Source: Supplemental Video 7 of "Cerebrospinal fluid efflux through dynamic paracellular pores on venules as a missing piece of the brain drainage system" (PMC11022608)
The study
The authors inject a fluorescent tracer into the cerebrospinal fluid (CSF) of living, anaesthetised mice and film the cortex through a closed cranial window (dura intact, glass coverslip), to study how CSF and interstitial fluid (ISF) leave the brain. They use healthy C57BL/6 mice and APP/PS1 mice, an Alzheimer's disease model.

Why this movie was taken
It is one of the real-time recordings of tracer near brain venules. Green is most likely FD4 (4 kDa fluorescein-dextran) infused into the cisterna magna, marking CSF/ISF; no red blood-plasma channel is shown. It looks like a single-plane camera (CCD) recording, which the paper made 0-100 µm below the pia. The text does not say which mice are shown. Single panel; printed scale bar 100 µm; no clock, and the frame interval is not given. The printed caption and the dashed arrow were added by the authors; the caption is their interpretation.

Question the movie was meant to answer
How does the tracer signal in and beside the vessel behave over time, and does it have any relation to movements of the vessel?

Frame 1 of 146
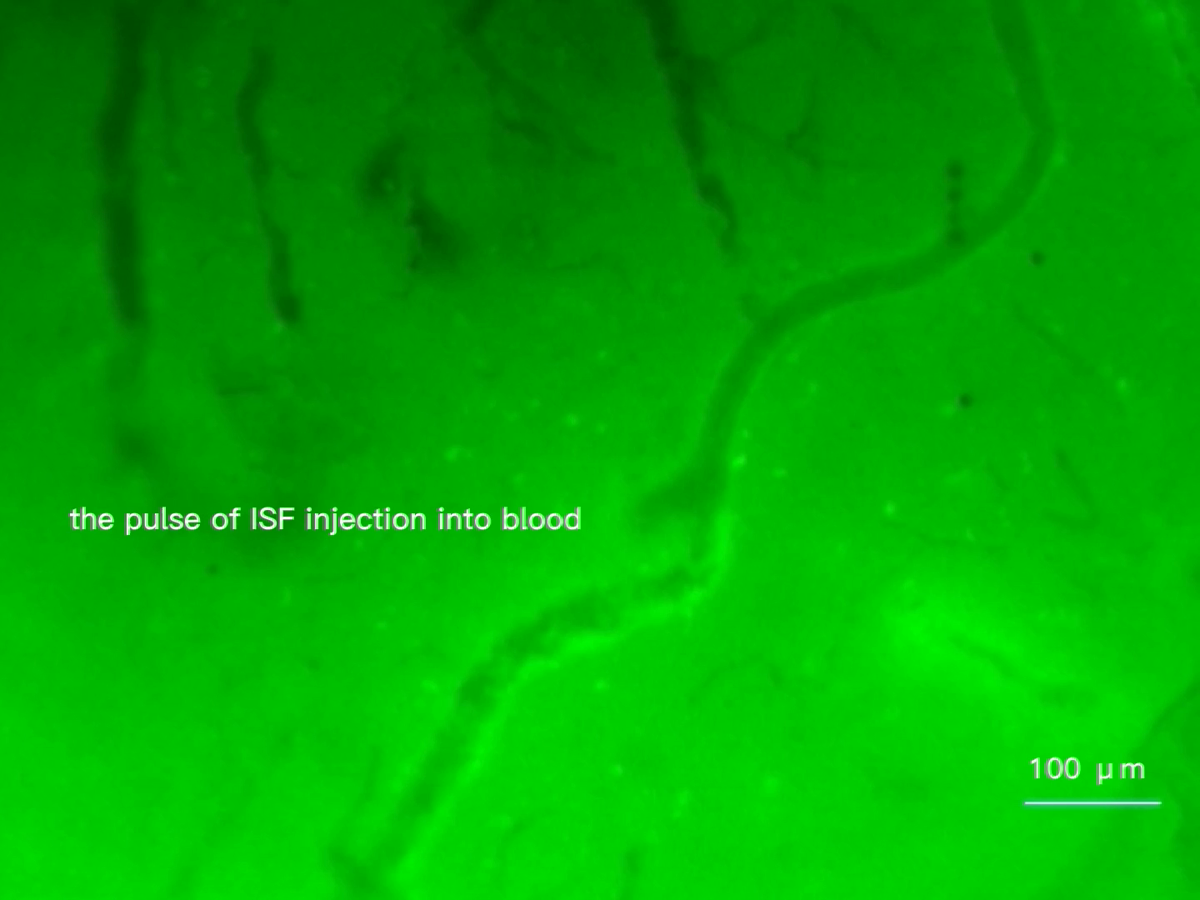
The cortex already holds tracer-laden fluid around its blood vessels, which stand out as darker channels because their blood carries less tracer and absorbs light. CSF bathes the pial vessels and follows their sheaths into the cortex, where it exchanges with ISF. How that fluid leaves is debated: along perivenous spaces, through the meninges or, as the caption proposes, directly into venular blood. That last route would require a 4 kDa dextran to cross an endothelium that normally restricts it. Heartbeat, breathing and slow changes in vessel calibre can all move perivascular fluid, so the recording asks whether tracer in or beside the vessel fluctuates with wall movement.

The long winding vessel, presumably the venule of interest, has a smooth, evenly dim upper course about 20 µm wide. Below its bend it is nearly 30 µm wide, its interior is mottled and brighter tracer borders its wall, suggesting perivascular fluid there. Other vessels are darker and fade out, probably as they leave the focal plane. Scattered bright puncta may be macrophages that have taken up tracer.

The dim lumen does not prove tracer is in the blood, since a single-plane camera also collects fluorescence from above and below. One frame shows neither flow nor pulsation.

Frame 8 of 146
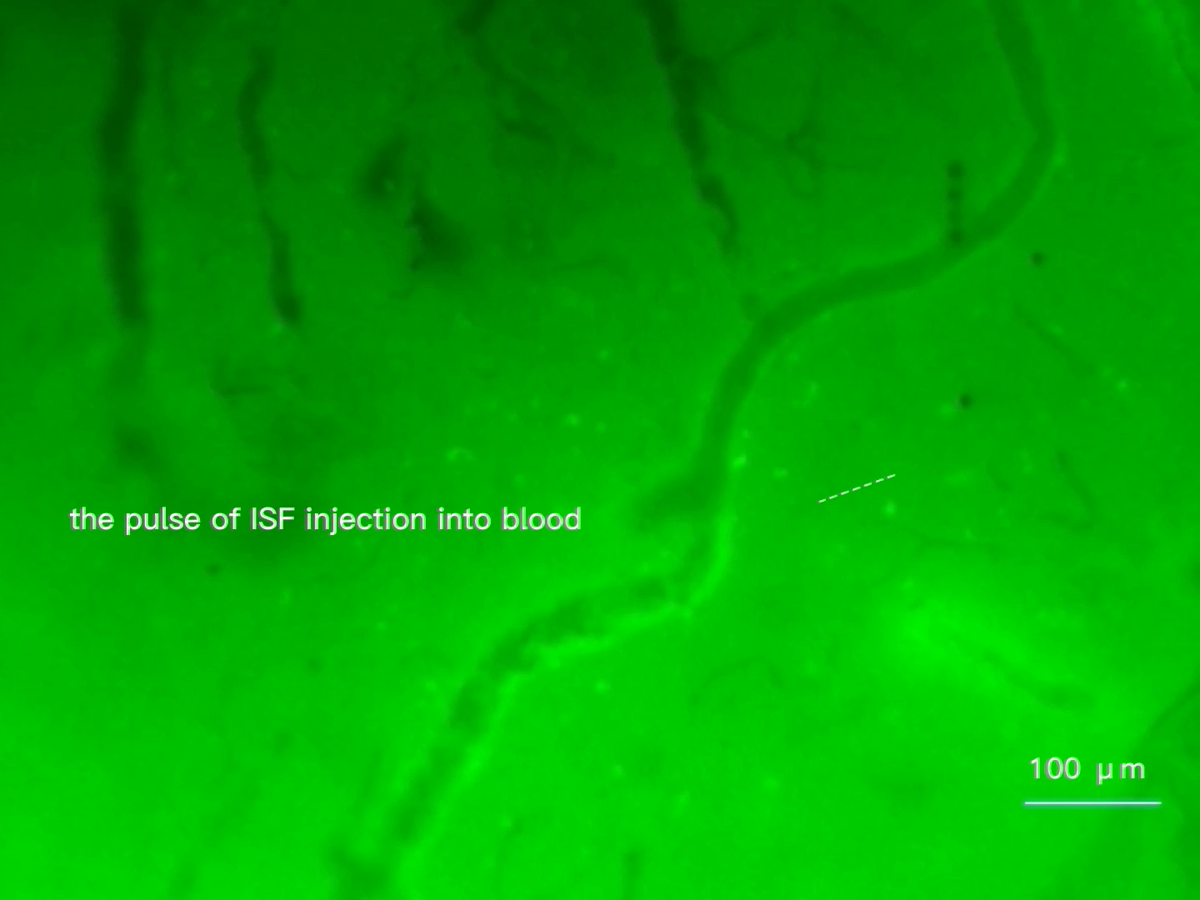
The venule's blood is flowing away from the junction while its wall stays put. Below the bend, dark patches separated by paler gaps move along the lumen together, about 7-10 µm at each new image, and largely keep their shapes as they go. Fixed tissue would not travel like this, so the patches are probably clusters of red cells absorbing light, carried along with paler plasma that may contain tracer. Clumps that hold their shape suggest blood moving almost as a plug, with little mixing.

The smooth course above the bend stays evenly dim and shows no markers to follow, so flow can be read only below. The unevenness begins near the bend, where a dark side branch meets the vessel. Streams from merging venules often run side by side before mixing, so part of the bright border I called perivascular could instead be tracer-rich plasma inside the lumen. Fluid entering through the wall would look similar here. The venule's outline and width do not visibly change.

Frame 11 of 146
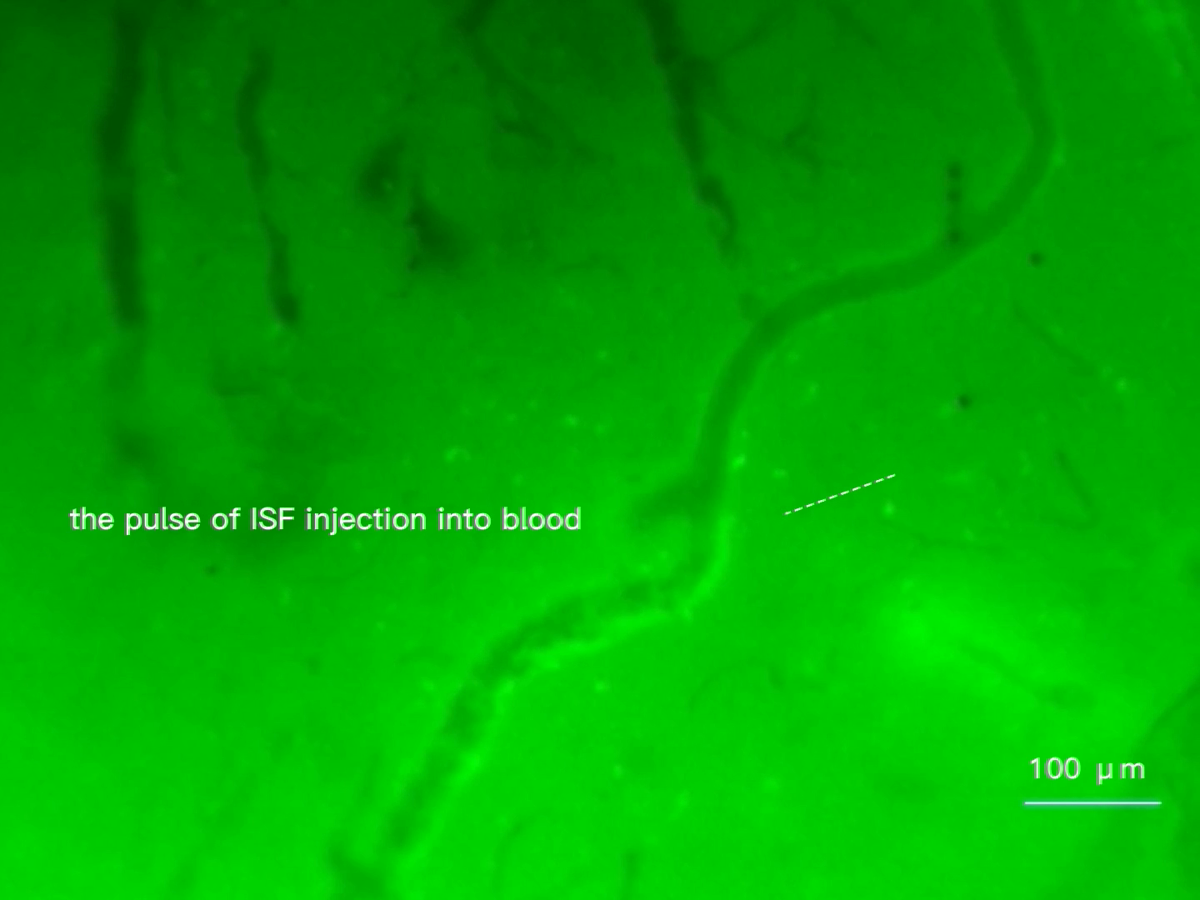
Blood in the lower venule advances again, while the tracer-bright band along the outer wall of the bend holds its place. The dark patches stay still at first, probably because the movie repeats camera images, then in the last step the whole pattern moves about 7 µm farther from the junction, with only small changes in clump shape. Direction is therefore clear, but without a clock the speed is not.

The band begins opposite the side branch and follows the outer wall into the bend. Farther along, its inner edge is ragged and follows the dark clumps, as expected if part of it is tracer-rich plasma sliding beside red cells. The steadier stretch could be a plasma layer or perivascular fluid.

The far dark vessels shift by a little over 1 µm in the same step, hinting at a small tissue movement, but the venule's width does not visibly change. The lengthening arrow is the authors' pointer, not moving fluid.

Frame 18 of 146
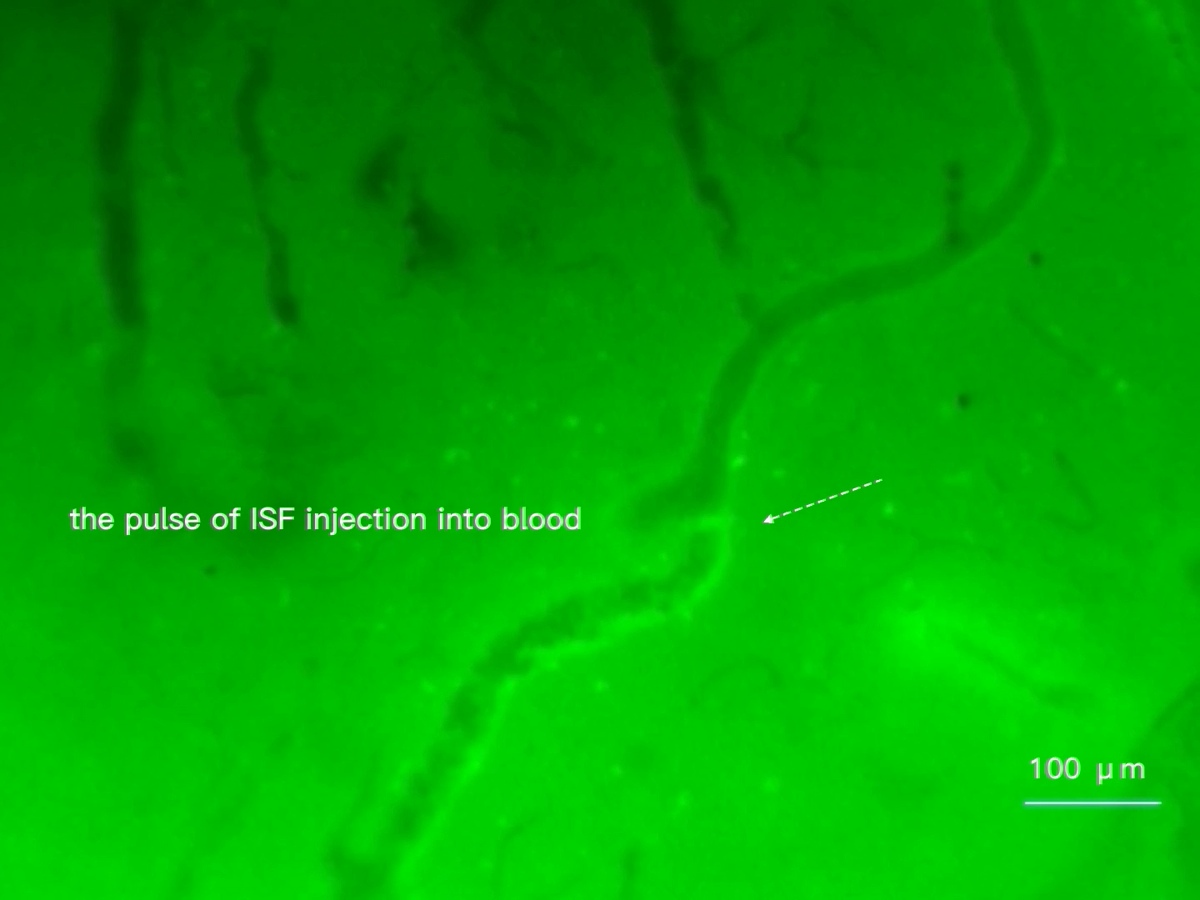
Tracer-rich fluid now reaches across the venule's lumen at the junction just as the blood below stops advancing, the first local change that could match the captioned "pulse". The lower column slips back toward the junction by about 4 µm, then stands still. In the same images a short bright streak appears at the outer wall opposite the branch and lengthens inward, separating the dark blood of the upper course and branch from the mottled blood below. The bright band along the outer bend persists and joins it.

The coincidence suggests that a brief rise of pressure downstream, or a drop upstream, checks the red-cell stream and lets bright fluid spread across. That fluid could enter through or beside the wall, but it could equally be tracer-bearing plasma already lying in the lumen along that wall. The branch itself shows no readable flow, so it may carry blood in or out.

The far vessels shift by about 1 µm as the flow checks. The wall at the junction shows no clear inward or outward movement, so a calibre change driving the streak is not evident.

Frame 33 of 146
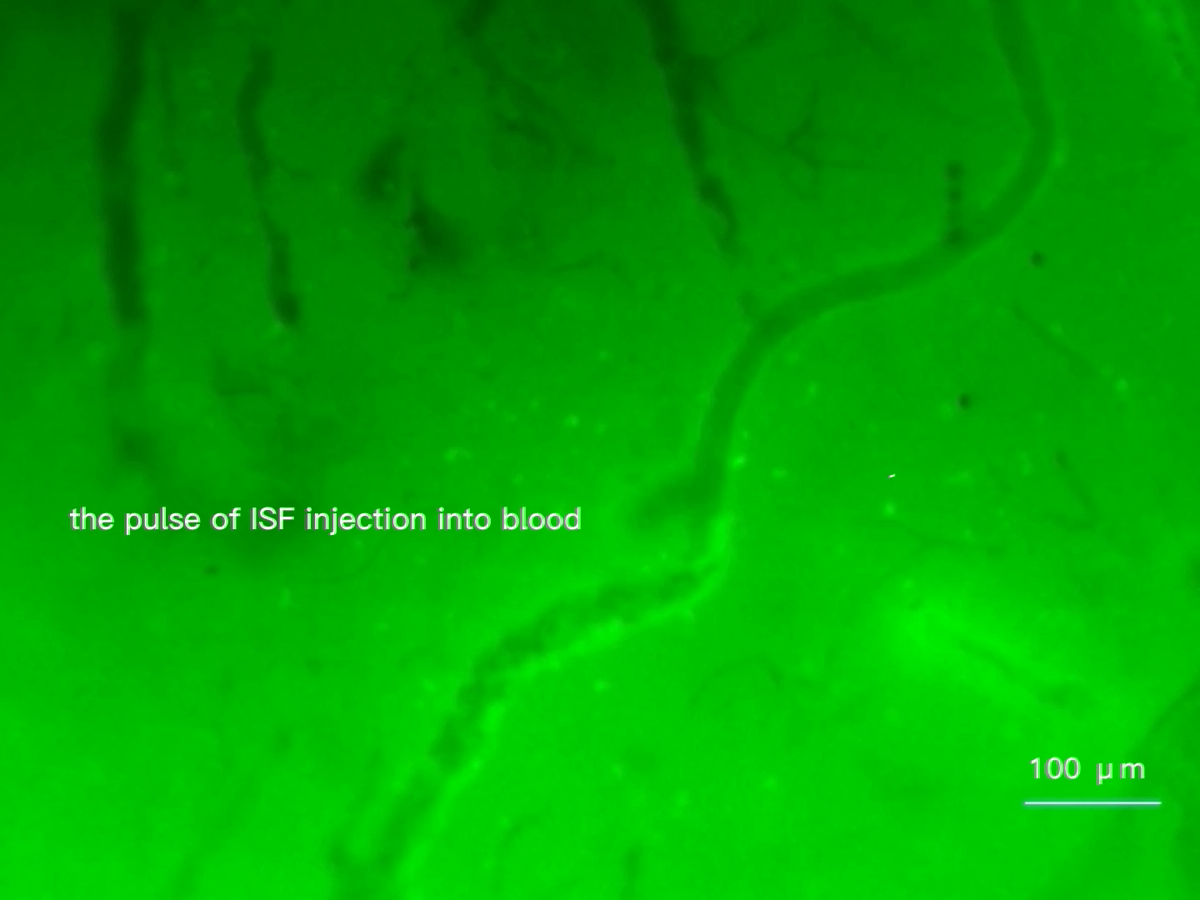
The venule's blood moves forward again, and tracer-bright fluid fills the space it leaves at the junction. The whole lower column advances about 5-7 µm at each new image, some 25 µm in all, with its clumps keeping their order. Its near end withdraws by roughly 15 µm and thins at the bend, while the streak first tilts and then broadens into a bright zone along the outer side. The bright band along the outer wall becomes more continuous.

This is therefore flow carrying a cut-off length of red-cell-rich blood away from the junction, with brighter, cell-poor fluid following behind it. The fluid may be plasma or may enter at the wall; either would be swept along in this way. The upper course and side branch stay dark, so the change is confined to the junction and below. A tracer-rich stream rising from a vessel beneath could also feed the gap, but none is visible.

The outer wall holds its position, so the apparent narrowing is of the dark core and not clearly of the vessel.

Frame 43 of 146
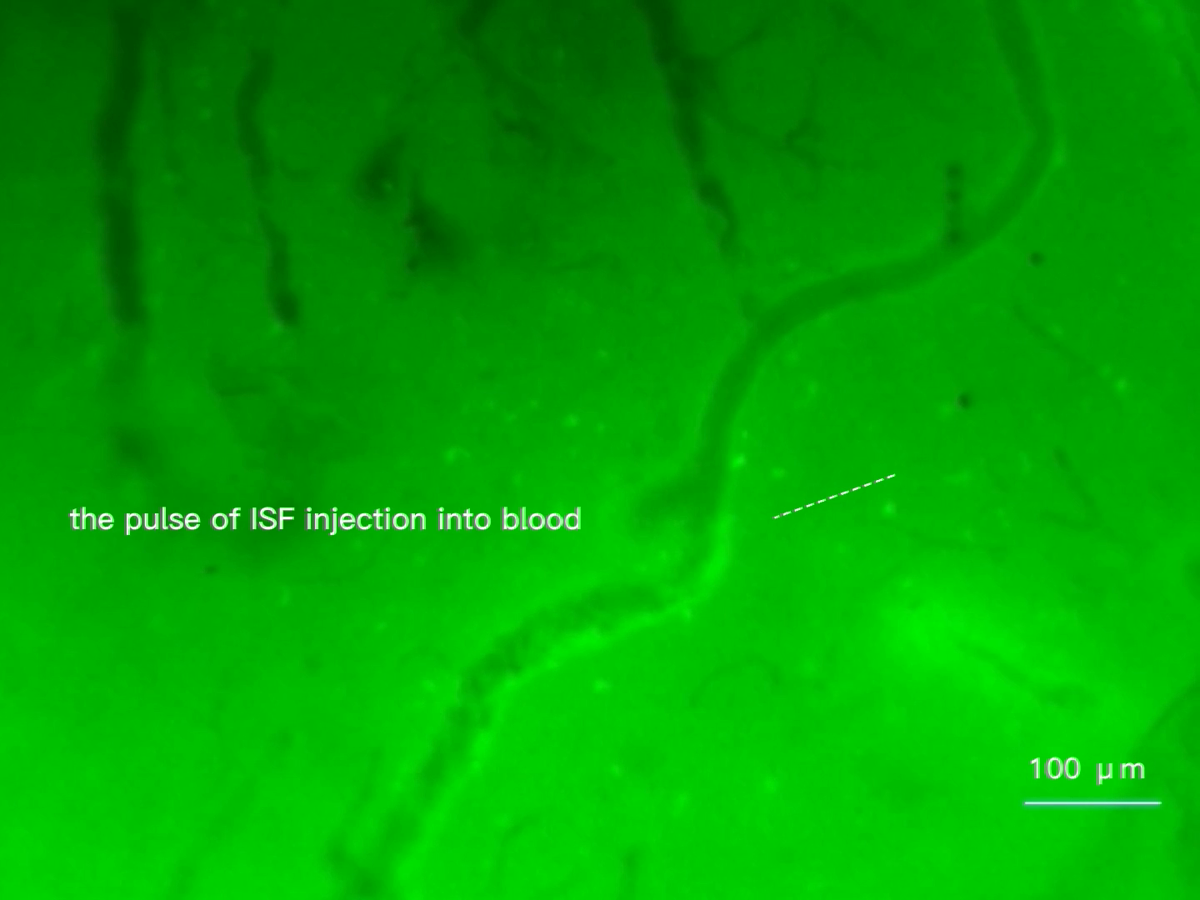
Blood gradually closes the pale gap in the venule: dim, red-cell-bearing blood now runs from the upper course through the junction and around the bend toward the lower column. That column keeps moving off at about 7-8 µm per new image. As it goes, a thin dim strip grows down from the junction along the inner side of the bright outer band, first faint and then complete. It is paler than the blood above, so it probably still shares the lumen's depth with tracer-bearing fluid.

The gap does not fill in where it lies. It travels downstream as a paler stretch between the old column and the new blood, so each interruption at the junction leaves a mark in the column. This may be one source of the mottling below the bend. Intermittent fluid entry through the wall, or alternating plasma and red-cell streams at the branch, could each make such marks.

The outer band persists beside the restored blood, consistent with a marginal plasma layer or perivascular fluid. The wall shows no clear calibre change as the gap closes.

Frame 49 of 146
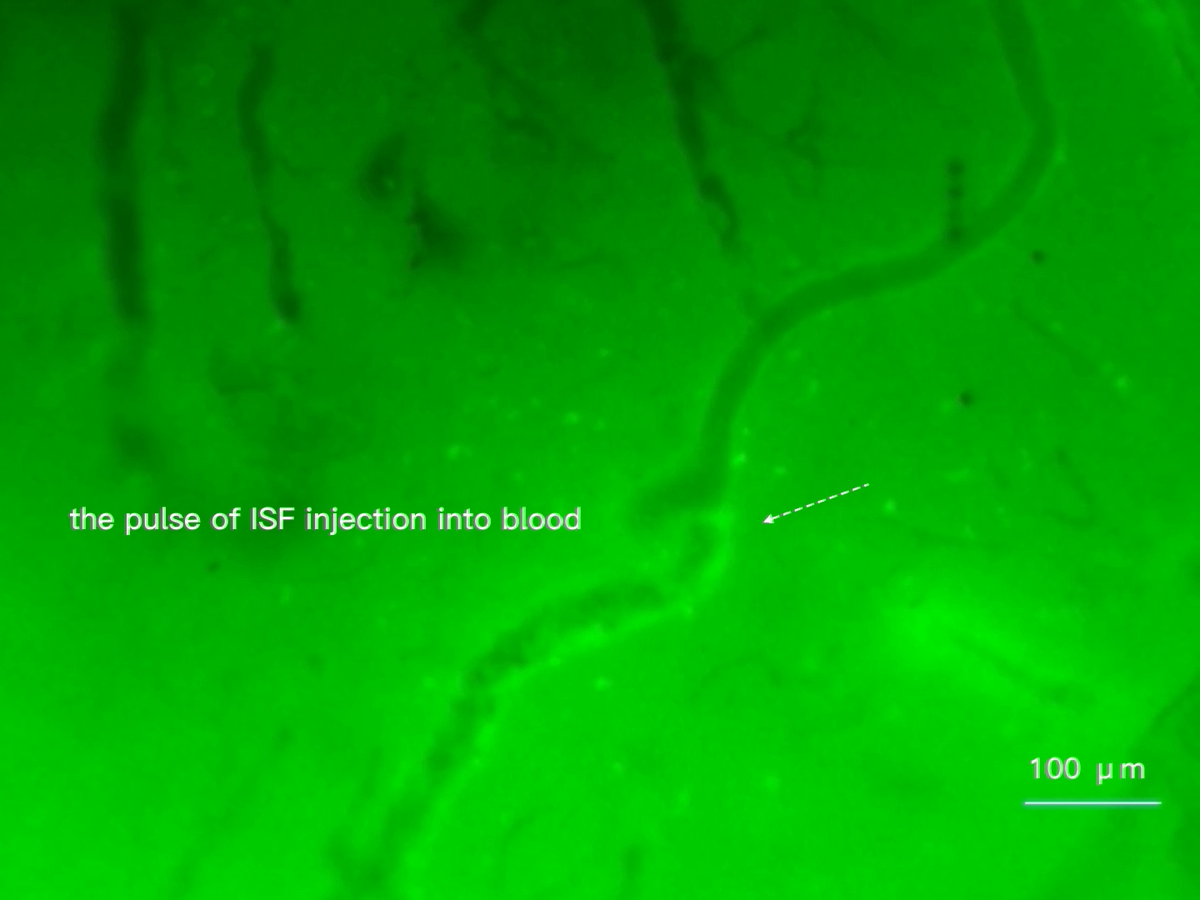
The venule has reopened its tracer-bright streak at the junction, at the same site as before and again as its blood checks. The dim bridge first persists, then in a single step the lower column slips back by about 4 µm and a narrow bright streak runs inward from the outer wall opposite the side branch. Dark blood remains in the bend right up to the streak, so tracer-rich fluid separates the two columns without clearing the lower one.

The streak returns about 32 frames after its first appearance. In the same step the cortex begins to move, by about 2 µm among the far vessels and a little over 1 µm near the venule. A halt in flow, a tissue shift and a new streak together suggest a shared pressure pulse, perhaps from breathing, though two events do not establish a rhythm.

The recurrence at one spot points to something fixed there: the branch geometry, an inlet from a vessel out of focus, or local entry of ISF through the wall, as captioned. The outer band persists and the venule's calibre does not visibly change as the streak returns.

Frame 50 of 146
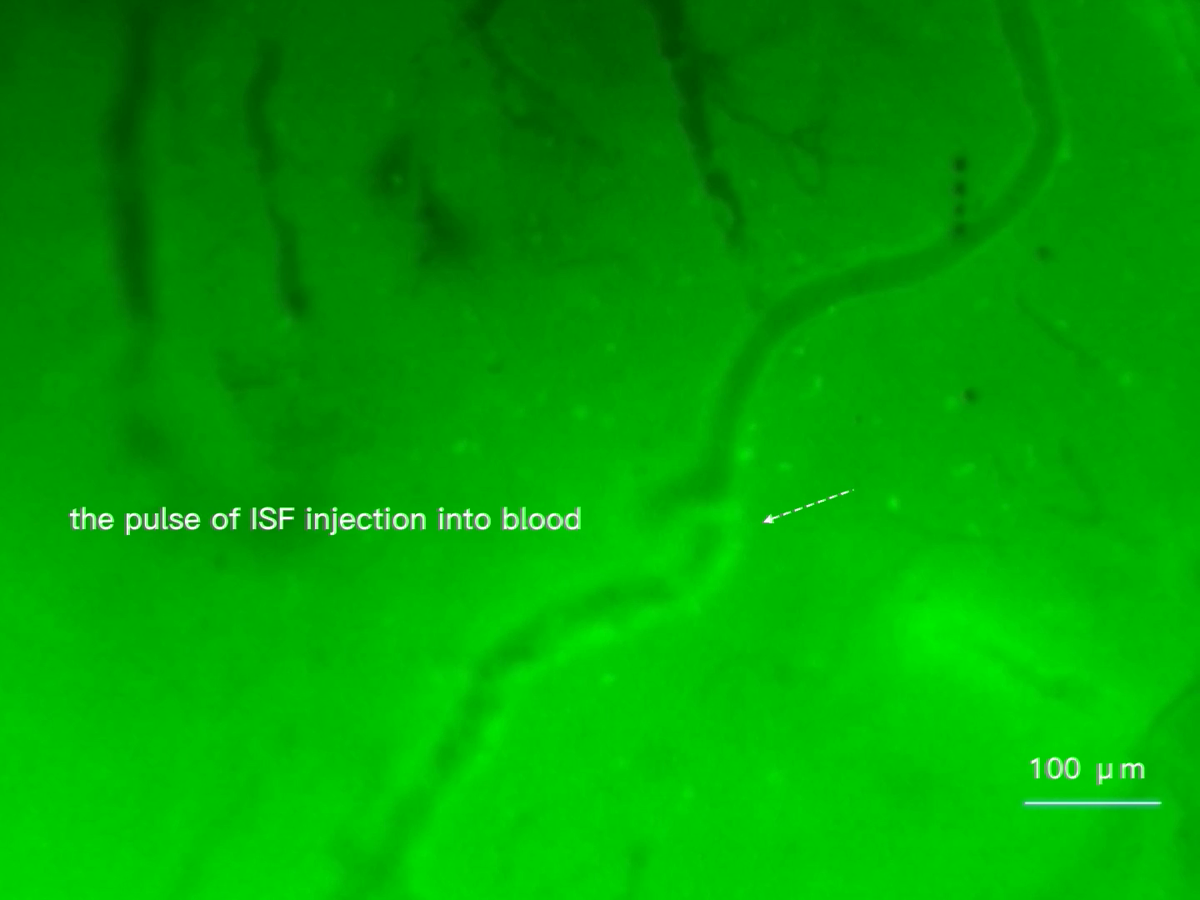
The cortex shifts as a whole in this step, carrying the venule, the neighbouring vessels and the bright puncta the same way by roughly 4-7 µm. The displacement is greater among the dark vessels far from the venule than on its other side, and some fine vessels sharpen, so the tissue probably also tilts or moves slightly in depth. Breathing or a small body movement could do this, but one shift cannot identify the source.

The venule moves with its surroundings without clearly widening or narrowing, so this is not vasomotion. Its tracer-bright streak travels with the junction, confirming that it belongs to the vessel or its immediate surroundings. The movement continues a smaller shift that began in the very step when the streak reopened, so the two may share a cause. The lower blood still does not advance.

Below the streak, the blood appears as a smoother, thinner dark core beside a broader bright band, most simply because that part of the vessel has moved out of focus.

